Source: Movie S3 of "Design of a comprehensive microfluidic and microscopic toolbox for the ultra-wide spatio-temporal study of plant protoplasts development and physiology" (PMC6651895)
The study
The authors hold protoplasts (cells stripped of their wall) of the moss Physcomitrella patens in a microfluidic chip with flowing culture medium, and follow their development with a small home-built microscope inside a light-controlled box.

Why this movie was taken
It belongs to a test of how the light cycle affects the protonema (chloronemata in the caption). The caption says continuous illumination; the other condition was 16 h light/8 h dark. The first frame is stamped "0 h Day"; the microscope software tags pictures as day or night, so any later stamps should be checked against the caption. Colour brightfield, 10x objective, no fluorescent marker. The text says these long-term measurements used Ppccd8 mutants. Recordings began 7 days after protoplast isolation, one picture every 10 min for about 80 h; the exact length of this file is not stated. The clear-centred outlined blocks are the walls of the U-shaped traps (inner length 60 µm, inner width 45 µm, openings 15 µm). No scale bar is visible in the two frames seen.

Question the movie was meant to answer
How do the chloronemata extend over time under this lighting, and does their rate of extension vary?

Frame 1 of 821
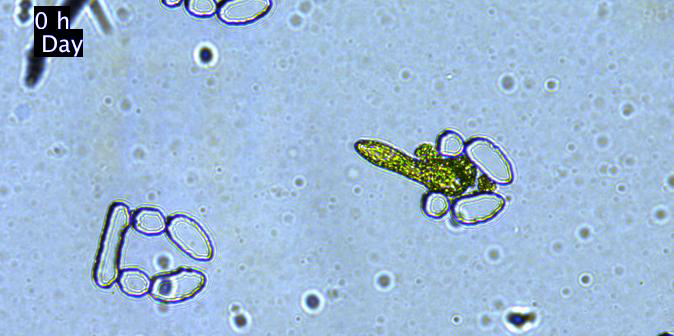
A young moss plantlet is rebuilding a filamentous body from what was a single wall-less protoplast seven days earlier. Its rounded base is packed with chloroplasts, which provide the contrast here, and it sits wedged between the trap walls. From it a blunt, tapering process, probably the first chloronemal filament, already reaches well into open medium, so a wall has re-formed and polarity is established. Smaller green lobes at the flank and rear could be new outgrowths or neighbouring cells; cross-walls cannot be resolved.

In moss protonema generally, the apical cell extends at its dome: actin directs vesicles carrying wall material to the tip, and turgor stretches the soft new wall. The apical cell then divides across its axis, leaving a subapical cell that can branch. Chloronemata are the slower, chloroplast-rich filaments, and the chloroplasts reaching close to this tip fit that identity. Photosynthesis feeds this growth, and light also acts as a developmental signal. The ccd8 mutant cannot make strigolactones, which normally restrain protonemal branching and colony spread.

Under continuous light, the experiment asks whether extension stays steady or varies, for instance with division or an internal clock. The "Day" stamp fits the caption, but one frame gives only the starting length, not a rate.

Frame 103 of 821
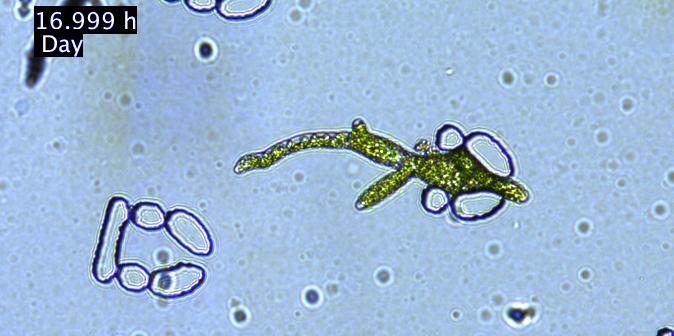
The main chloronema is growing at its tip, dividing and starting to branch. Over 17 h its apex advances about one and a half times the trap's 60 µm inner length, while a cross-wall that becomes visible at about 7.3 h stays in place, so the new length is being added at the dome. Extension is uneven under "Day" stamps throughout: it is fastest at about 2-6 h, falls to roughly half that at 6-8 h as the wall appears, partly recovers, then drops to its slowest over the last 3 h. A division-linked pause fits the first slow phase; new branches competing for resources could add to the later one. The apical cell is now paler and narrower, probably because its chloroplasts are spread through a growing vacuolated cell.

Branching follows the cross-walls. One branch bulges out by about 6.7 h just behind an apparent earlier wall, and a fresh bulge has formed by about 15 h behind the newer one, as expected of subapical cells setting up new polarity sites. Another process now emerges through the rear of the trap. The flank lobe noted earlier has shrunk, so it does not look like a developing branch.

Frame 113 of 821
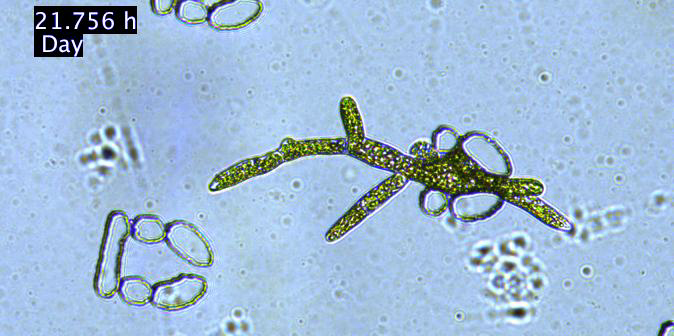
Every tip has extended, but growth has shifted toward the younger branches. From 17.3 to 21.1 h, where the stamps skip about 3.4 h between neighbouring images, the main apex barely advances, while the upper side branch changes from a bulge to a short filament and the lower branch and rear process also lengthen. A bulge then appears on the main filament behind a constriction that is probably a fresh cross-wall, so division of its apical cell may explain the slow phase, though competition remains possible. A faint band across the lower branch may be another new wall. A second process has also emerged at the rear.

The final stamps allow only 20 min for that bulge, the second rear process and tip advances comparable to or larger than those of the preceding four hours. That far exceeds known chloronemal growth (several µm per hour), so time is probably missing from the clock; no rate should be calculated across this step.

The flank lobe has not extended; it only looks larger here because the focus changed.

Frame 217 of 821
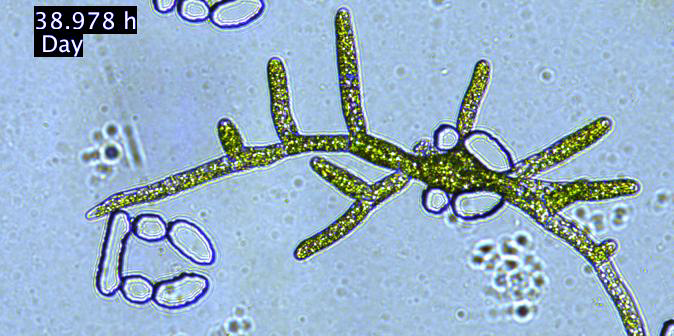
The plantlet is turning from a few filaments into a bushy protonema, with every measurable tip still extending under unbroken "Day" stamps. The main apex grows slowly until about 27.7 h, when a faint band crosses its apical cell, then accelerates to about three times that pace, at least 10 µm/h by trap dimensions, at 30-33 h before slowing again. A distinct wall at the band's position by 33.0 h supports a division-linked slow phase. The apex regained speed while branches multiplied, which weakens competition as the explanation. The upper side branch is quickest slightly earlier, at about 28-32 h, and its change is gentler, while the long rear filament keeps a nearly steady pace, so a plant-wide clock is not evident.

Each subapical cell seems to establish a new tip just behind its leading wall: the main filament bulges there by 33.0 h, and the lower branch forks. Further outgrowths emerge between the trap walls by about 24 h. On meeting the second trap, the main apex slides along it, still extending. The long rear filament leaves view, so its rate is lost.

The flank lobe still has not elongated, so it is not acting as a branch.

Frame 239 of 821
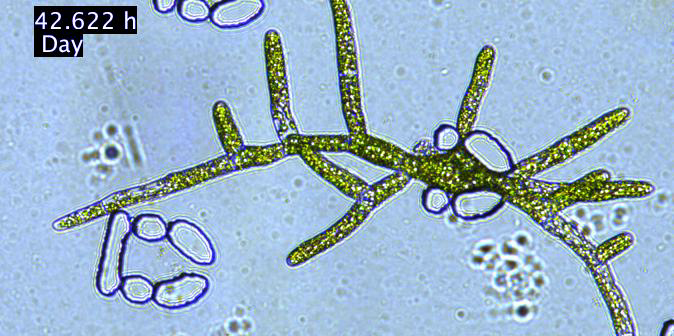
The protonema is filling in through staggered tip growth, division and branching. In one filament behind the trap, chloroplasts part into a pale band by 39.6 h and a distinct wall crosses the same place by about 41 h; its apex seems slow through this division and then quickens, as the main apex did earlier. A cross-wall also appears in the long upper branch by 41.6 h, before its tip leaves view.

The main apex advances past the second trap, easing somewhat after 41 h as a pale zone forms in its apical cell, perhaps preparing to divide. Slowdowns falling at different times in different filaments, under unbroken "Day" stamps, point to each cell's own cycle rather than a plant-wide clock.

From about 40.3 h a new lobe rises behind a rear tip, and the bulge on the long rear filament becomes a short branch. The forked branch reaches the main filament and keeps extending across it; the dark overlap is probably stacked chloroplasts, not fusion.

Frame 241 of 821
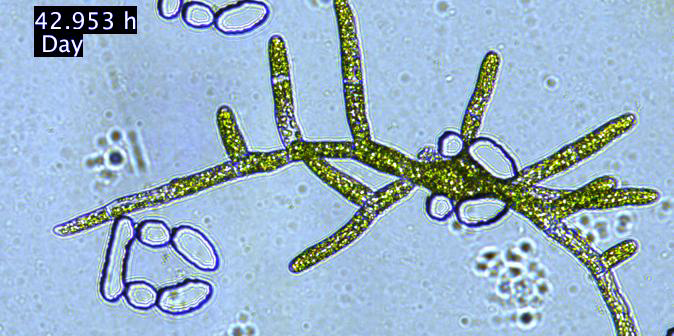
Apical cells in separate filaments appear to be completing division while overall form barely changes. The pale zone in the main apical cell has resolved into a thin line across it beside the second trap, supporting the earlier suggestion that this cell was preparing to divide. In the upper side branch, a pale band now crosses a region that looked continuous 20 min earlier, probably a young cross-wall. In moss protonema, chloroplasts clear from the division site while the phragmoplast builds a plate across it. The wall already noted in the long upper branch is clearer too. A slight refocus could have sharpened all three, so this interval does not fix when the walls formed.

The plant and traps shifted together. Measured against the traps, the main apex and lower forked branch advanced slightly, while most other tips barely moved. Division therefore need not stop extension completely, but 20 min is too short for a reliable rate or a test of synchrony.

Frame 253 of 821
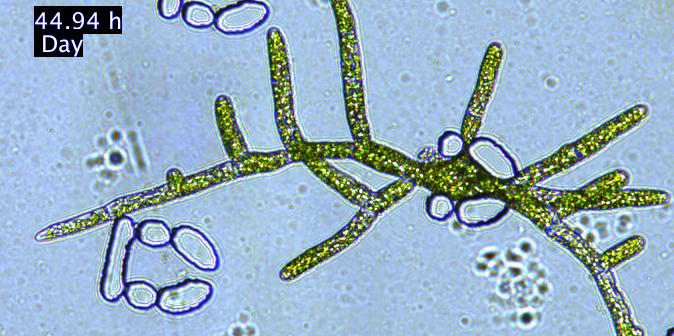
The main filament is growing at its tip and adding a branch at the same time. After the apical division, its apex advances steadily, roughly 15-20 µm in 2 h judged from the trap dimensions, about twice most other tips. This again fits growth resuming after division, though the fast, pale, tapered apical cell could also be shifting toward caulonemal character.

Behind it, a slight shoulder swells into a bulge by about 43.6 h and becomes a chloroplast-filled knob by 44.9 h. A non-dividing cell flank has probably become a new growth pole, where localised wall loosening lets turgor push it out. The knob sits well behind the wall beside the trap, but right at a sharp edge where a chloroplast-packed stretch gives way to a sparse one. That edge was there before the knob rose and probably marks an older, unresolved cross-wall, which would again put the branch at the front end of its cell.

The upper side branch stalls until about 44 h, then extends again. Its pale band vanished within 20 min, so calling it a young cross-wall was premature; chloroplast movement alone can open such gaps. A thin line across the filament emerging beside the upper trap wall is a better candidate for a new wall.

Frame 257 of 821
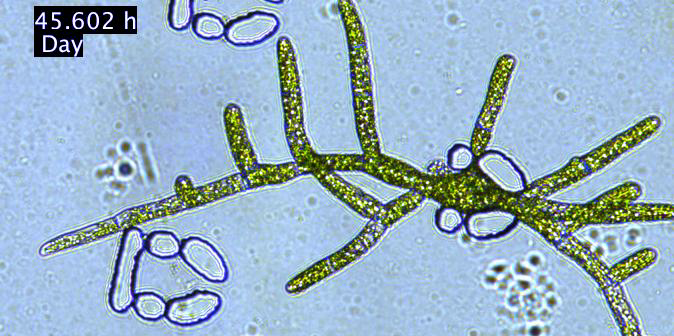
The plant is setting up another branch while its existing tips keep extending. On the upper of the rear filaments, the subapical cell swells on its flank just behind a cross-wall, and the slight shoulder at 44.94 h is a more distinct bump by 45.6 h. This is where earlier branches arose. Probably polarised secretion and local wall loosening are letting turgor push out a new dome there.

The knob on the main filament also rises by a few µm. No wall is sharp at its base, but chloroplasts crowd beneath it and thin out abruptly just ahead of it, as they would if an unresolved cross-wall divided two cells there. Both young branches therefore probably sit at the front end of their cells.

Measured against the traps, the main apex and the apex of the newly budding rear filament each advance roughly 3-4 µm in 40 min, while the upper side branch barely moves. The lead over other tips in my last note is not evident here, so a caulonemal shift remains unproven.

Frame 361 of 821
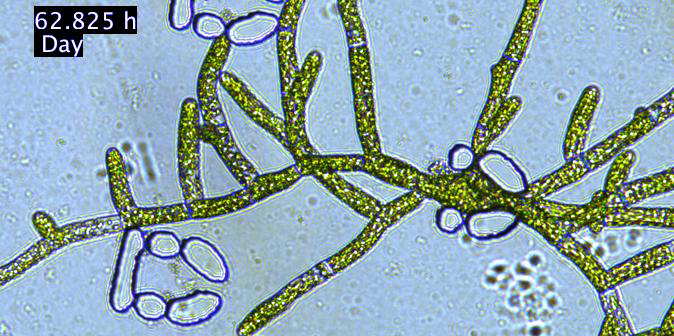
The protonema is turning the cells behind its tips into side branches. Along the main filament, the knob becomes a long branch, a second bud appears behind the trap-side wall by 51.6 h, and a third rises nearer the apex by 60.2 h. In the upper side branch, a wall is distinct by 54.2 h, with chloroplasts packed beneath it; a lobe bulges there by 55.5 h, so cytoplasm probably gathers at the new growth site first. A line now crosses the main filament at the former knob's base, so that branch too lies just behind a wall.

The main apex extends at roughly 5 µm/h until it leaves view. The lower forked branch creeps until about 57 h, then roughly doubles its pace as a cross-wall becomes visible, again suggesting division-linked pacing under constant "Day" stamps.

The short upper branch meets a trap wall at about 57 h, just as a new cross-wall shows in it. From about 60 h it bows sideways, probably because turgor-driven growth continues against the obstacle. Its subapical cell meanwhile buds just behind that wall, on the outside of the bend, by about 61.5 h, and the bud reaches the knob-derived branch by 62.8 h.

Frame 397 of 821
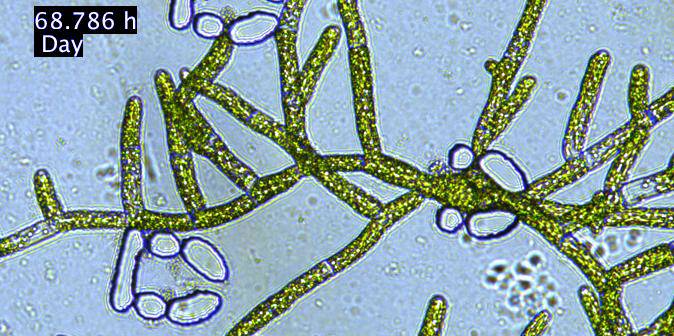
The protonema's first-generation side branches are maturing into dividing filaments, while crowding bends some of them. On the main filament, the branch behind the trap-side wall speeds up to roughly 10 µm/h, then loses nearly half its pace by the end as a faint line, perhaps a new wall, crosses it. The older knob-derived branch gains a distinct wall by about 66.5 h without a clear stop, so division may slow tip growth but need not halt it. "Day" stamps persist throughout.

The short upper branch, blocked by the trap wall, buckles further. The side branch from its subapical cell grows onto the knob-derived branch and lies along it as a dark overlap, and the knob-derived tip swings aside. That fits compression by turgor-driven growth, though the lower forked branch, meeting the buckled filament around 63-65 h, may also push. Its tip appears beyond that filament by about 68 h, so it probably passes over or under it.

Chloroplasts refill the pale stretch beside the trap, showing that such gaps can reflect redistribution. The third bud becomes a short branch, and several rear tips lengthen.

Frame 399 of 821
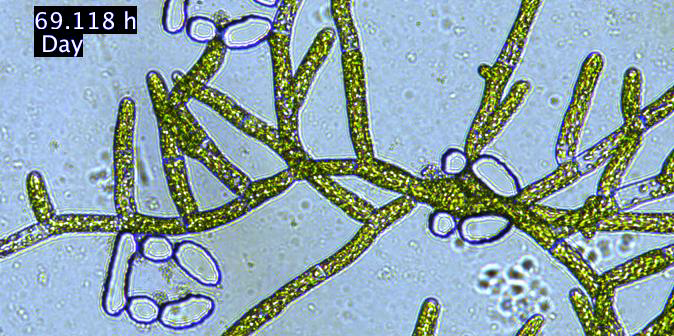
Tip growth continues slowly, with no new outgrowth or clearly new wall over these 20 min. Measured against the traps, which have shifted along with the plant, the knob-derived branch, the branch behind the trap-side wall and the youngest branch near the main apex each advance at most about 2 µm. This is close to the measurement limit, but it fits ordinary chloronemal extension and gives no sign that the branch behind the trap-side wall has regained its earlier speed.

The clearest change is inside the buckled branch, where chloroplasts partly fill a pale pocket just beyond its basal wall. They have probably been moved along the cytoskeleton or displaced by a shifting vacuole, again showing that a pale gap alone does not mark a division. The pale band in the lower forked branch persists without a distinct wall. The buckled branch keeps its bend, so any further compression is too slow to detect here.

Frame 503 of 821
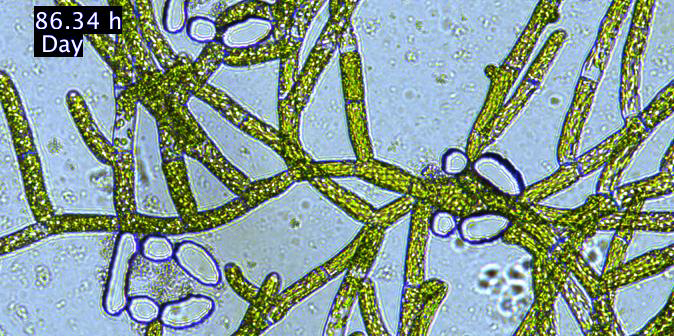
The protonema is adding another order of branches, and its blocked branch escapes through the trap wall. Chloroplast-filled material shows on the far side of the narrow gap between two pillars from about 69.4 h, and by 70.8 h a clear tip grows on into that trap. The dome has probably deformed to fit; moss protonemata pass gaps far narrower than themselves in other microdevices (PMC5431147). By 78 h the filament also buds on the near side of the gap.

In the branch behind the trap-side wall, the earlier faint line has proved to be a cross-wall. The subapical cell buds just behind it by 74.7 h, and that bud is a curved filament by 86.3 h. Another bud forms on the long lower filament.

The youngest branch near the main apex extends at about 6 µm/h, peaks near 9 at 74.7-77.7 h, then roughly halves as a wall becomes visible by 80.7 h. A dip at division under unbroken "Day" stamps again suggests cell-cycle pacing, though that branch alone cannot exclude a clock.

Two filaments grow in from below and bear branches of their own, while a rounded lobe on the upper rear filament stays short, so starting a bud does not guarantee outgrowth. Just beyond the new bud's wall, one cell becomes pale by 86.3 h; vacuole expansion or chloroplast relocation is likely, damage possible.

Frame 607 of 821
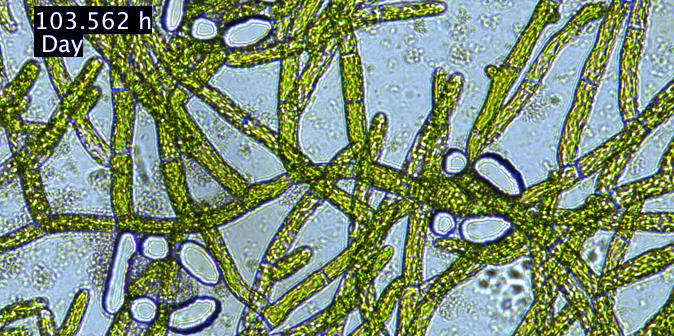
The protonema is adding branches and filling its gaps. On the youngest branch near the main apex, the subapical cell buds just behind a cross-wall by about 88.3 h. The new branch then extends at a nearly steady pace through 103.6 h, roughly 6-8 µm/h by trap dimensions, and crosses a neighbour without an obvious stall. Its polarised secretion and turgor probably go uninterrupted. With "Day" stamps throughout, it shows no strong daily rhythm, although pauses shorter than about 3 h could be missed. By contrast, the longer filament beside the persistent short lobe creeps forward, so pace still differs between tips.

Other tips grow over the main filament, and one filament enters the lower trap and curves inside. A bud beside a cross-wall at 100.6 h is a short branch by 103.6 h.

The pale cell refills with chloroplasts by 89.3 h, so lethal damage, which I left open, is very unlikely; redistribution fits better. From about 100-102 h fine granules gather in the medium around the filaments, perhaps microbes or released material; tips still advance at that point.

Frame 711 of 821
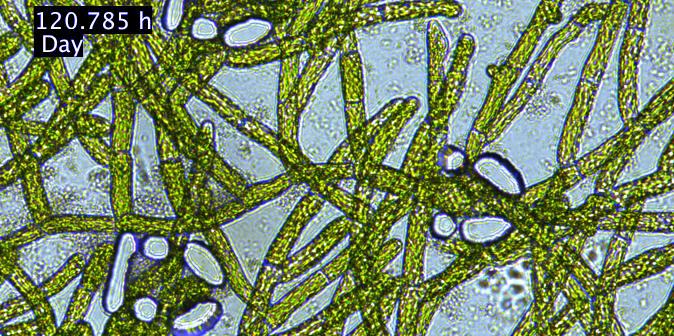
The protonema's tip growth slows almost everywhere, then restarts in only a few places. From 103.6 to about 109 h several apices still advance, including the upright pair beside the right trap, the filament beside the left trap and a short lower branch. The share of open medium newly covered in 4 h falls from about 4% at 101-105 h to 1% at 105-109 h and about 0.1% at 109-117 h, while "Day" stamps persist. Tip secretion or wall loosening has probably slowed across the visible plant. Staggered cell divisions alone explain this poorly, so my emphasis on individual cell-cycle pacing now looks too strong. The slowdown follows within hours of the granules appearing in the medium, so microbes or a change in flow or nutrients are candidates, as are crowding, shading or temperature; timing alone does not show the cause, and one shared stop does not establish an internal clock.

From about 115-117 h one upright apex resumes as a broader, then paler, tapered tip, and a similar narrow tip is visible above the main filament by 120.8 h. The short lower branch lengthens again after about 117 h and reaches a crossing filament. The upper branch stays stalled. Chloroplast-sparse apices fit renewed extension, perhaps a caulonemal shift, but shape alone cannot settle that. Filaments now fill much of the lower trap, and the persistent short lobe remains arrested.

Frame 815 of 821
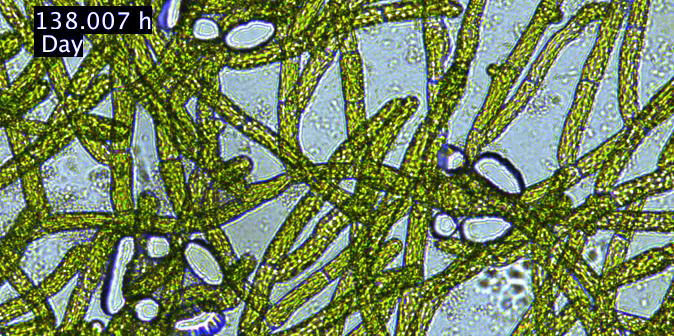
Growth is now confined to a subset of apices that push through the tangle while others remain arrested. The narrow apex above the main filament lengthens from the start. The darker upright beside the right trap creeps until 123.8 h, then advances steadily and leaves view by about 135 h. The filament beside the left trap reaches the main filament by about 129 h and probably passes over or under it, emerging as a blunt tip by 135-138 h. Another apex curls out of that trap through an opening, and a further lobe appears beside the main filament by 132.4 h.

The upper branch and central pair stay fixed with open medium ahead, so contact or lack of space does not explain their arrest. Their polarised secretion or wall loosening has probably stayed low while neighbours restarted. The short lower branch, by contrast, meets a crossing filament by about 122 h and shows no advance beyond it, so obstruction could hold that one. Staggered recovery under unbroken "Day" stamps weakens a shared clock or a uniform medium limit, but recovery is slight: less than 1% of the remaining open medium is newly covered in any 4 h. Local shading or ageing remains possible.

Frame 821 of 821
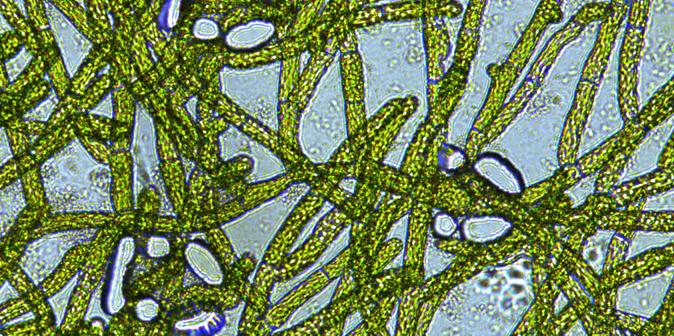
Nearly the whole protonema holds still while one apex keeps pushing through the tangle. The blunt tip that crossed the main filament above the left trap rises a few µm farther into the open gap. Its opposite side and the nearby cross-walls stay in place, so this is tip growth rather than drift. Vesicle delivery and wall loosening probably remain active at its dome, and its crossing evidently did not end extension. The apex beside the trap opening and the newest lobe move so little that their growth is at the measurement limit. The clock disappears after 138.67 h, so the final rate is only approximate.

The central pair, upper branch and persistent short lobe remain arrested although open medium is still nearby, and their retained chloroplasts and intact outlines give no sign of cell death.

Over the whole recording, extension is therefore uneven between filaments and through time. Early slow phases often accompanied division, but the broad slowdown that began at about 105-109 h, and from which only some tips recovered, needs another influence. Continuous "Day" stamps and staggered recovery leave a daily clock undemonstrated.

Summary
A moss plantlet, regenerated from a wall-less protoplast, builds a protonema by repeating three steps: apical cells extend at their domes, divide across their axis, and leave subapical cells that usually bud just behind the new wall. Turgor and polarised secretion probably drive each tip, with photosynthesis supplying the carbon. At 0 h one blunt filament leaves a rounded, chloroplast-packed base. A first branch and a cross-wall appear at about 7 h, and by 42.6 h several branches radiate from both ends. From 43 to 63 h cells along the main filament bud in turn, and one branch meets a trap wall and bends; at 69-71 h it emerges through the gap between two pillars. By 86 h the branches carry branches of their own and filaments cross. Fine granules gather in the medium from about 100-102 h. Tip advance then collapses over most of the view between 105 and 109 h, and only some tips resume. By the end (last stamp 138.67 h) a dense mat fills most of the view, and many tips stand still although their cells keep their chloroplasts.

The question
The movie answers this partly. Chloronemata extend at their tips and their rate clearly varies, commonly about 5-10 µm/h; the trap's stated length and width give scales differing about 1.5-fold, so relative changes are safer than absolute rates. Slow phases often coincide with new cross-walls (6-8 h, 24-33 h, 39-43 h, 74-81 h; frames up to 103, 217, 241 and 503), although one branch divided without a clear stop. The broad slowdown is different: open medium newly covered per 4 h falls from 2-4% before 105 h to about 0.1% at 109-117 h and stays below 1% (frames 607-821). It needs another cause. "Day" stamps throughout agree with the caption. I saw no convincing daily rhythm, but tips leave view, filaments overlap, the stamps skip 3.4 h after 17.3 h, and more time seems missing near 21.4 h. Without the light/dark movie, the effect of lighting cannot be judged.

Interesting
Division-linked slowing: several apices slow as a wall forms, then quicken. Wall building may compete with the tip for vesicles or cytoskeleton. Confidence is moderate; test by tracking tip speed with microtubule and nuclear markers.

Collapse and selective arrest: most visible tips slow at about 105-109 h, within hours of the granules appearing, and some stay stopped beside open medium. A short lobe on the upper rear filament stays short from about 63 h to the end, so its arrest has a different start. Microbes, a flow or nutrient change, local hormones, ageing or shading might hold these tips. I am confident in the arrest but not its cause. Test by changing the flow, checking sterility, adding a strigolactone analogue to this ccd8 mutant, comparing wild type, and imaging exocytosis at arrested tips.

Buckling, then escape: the branch blocked by a trap wall at about 57 h bows, its subapical cell buds at the bend, and by 70.8 h its tip has grown through a gap much narrower than the filament. Continued turgor-driven growth probably compresses it until the dome deforms into the gap, as moss protonemata do in purpose-built microgaps (PMC5431147). Another filament may also push on the bend. I am confident in the passage and moderately so in the cause; test with deformable posts, graded gaps and changes in osmolarity.

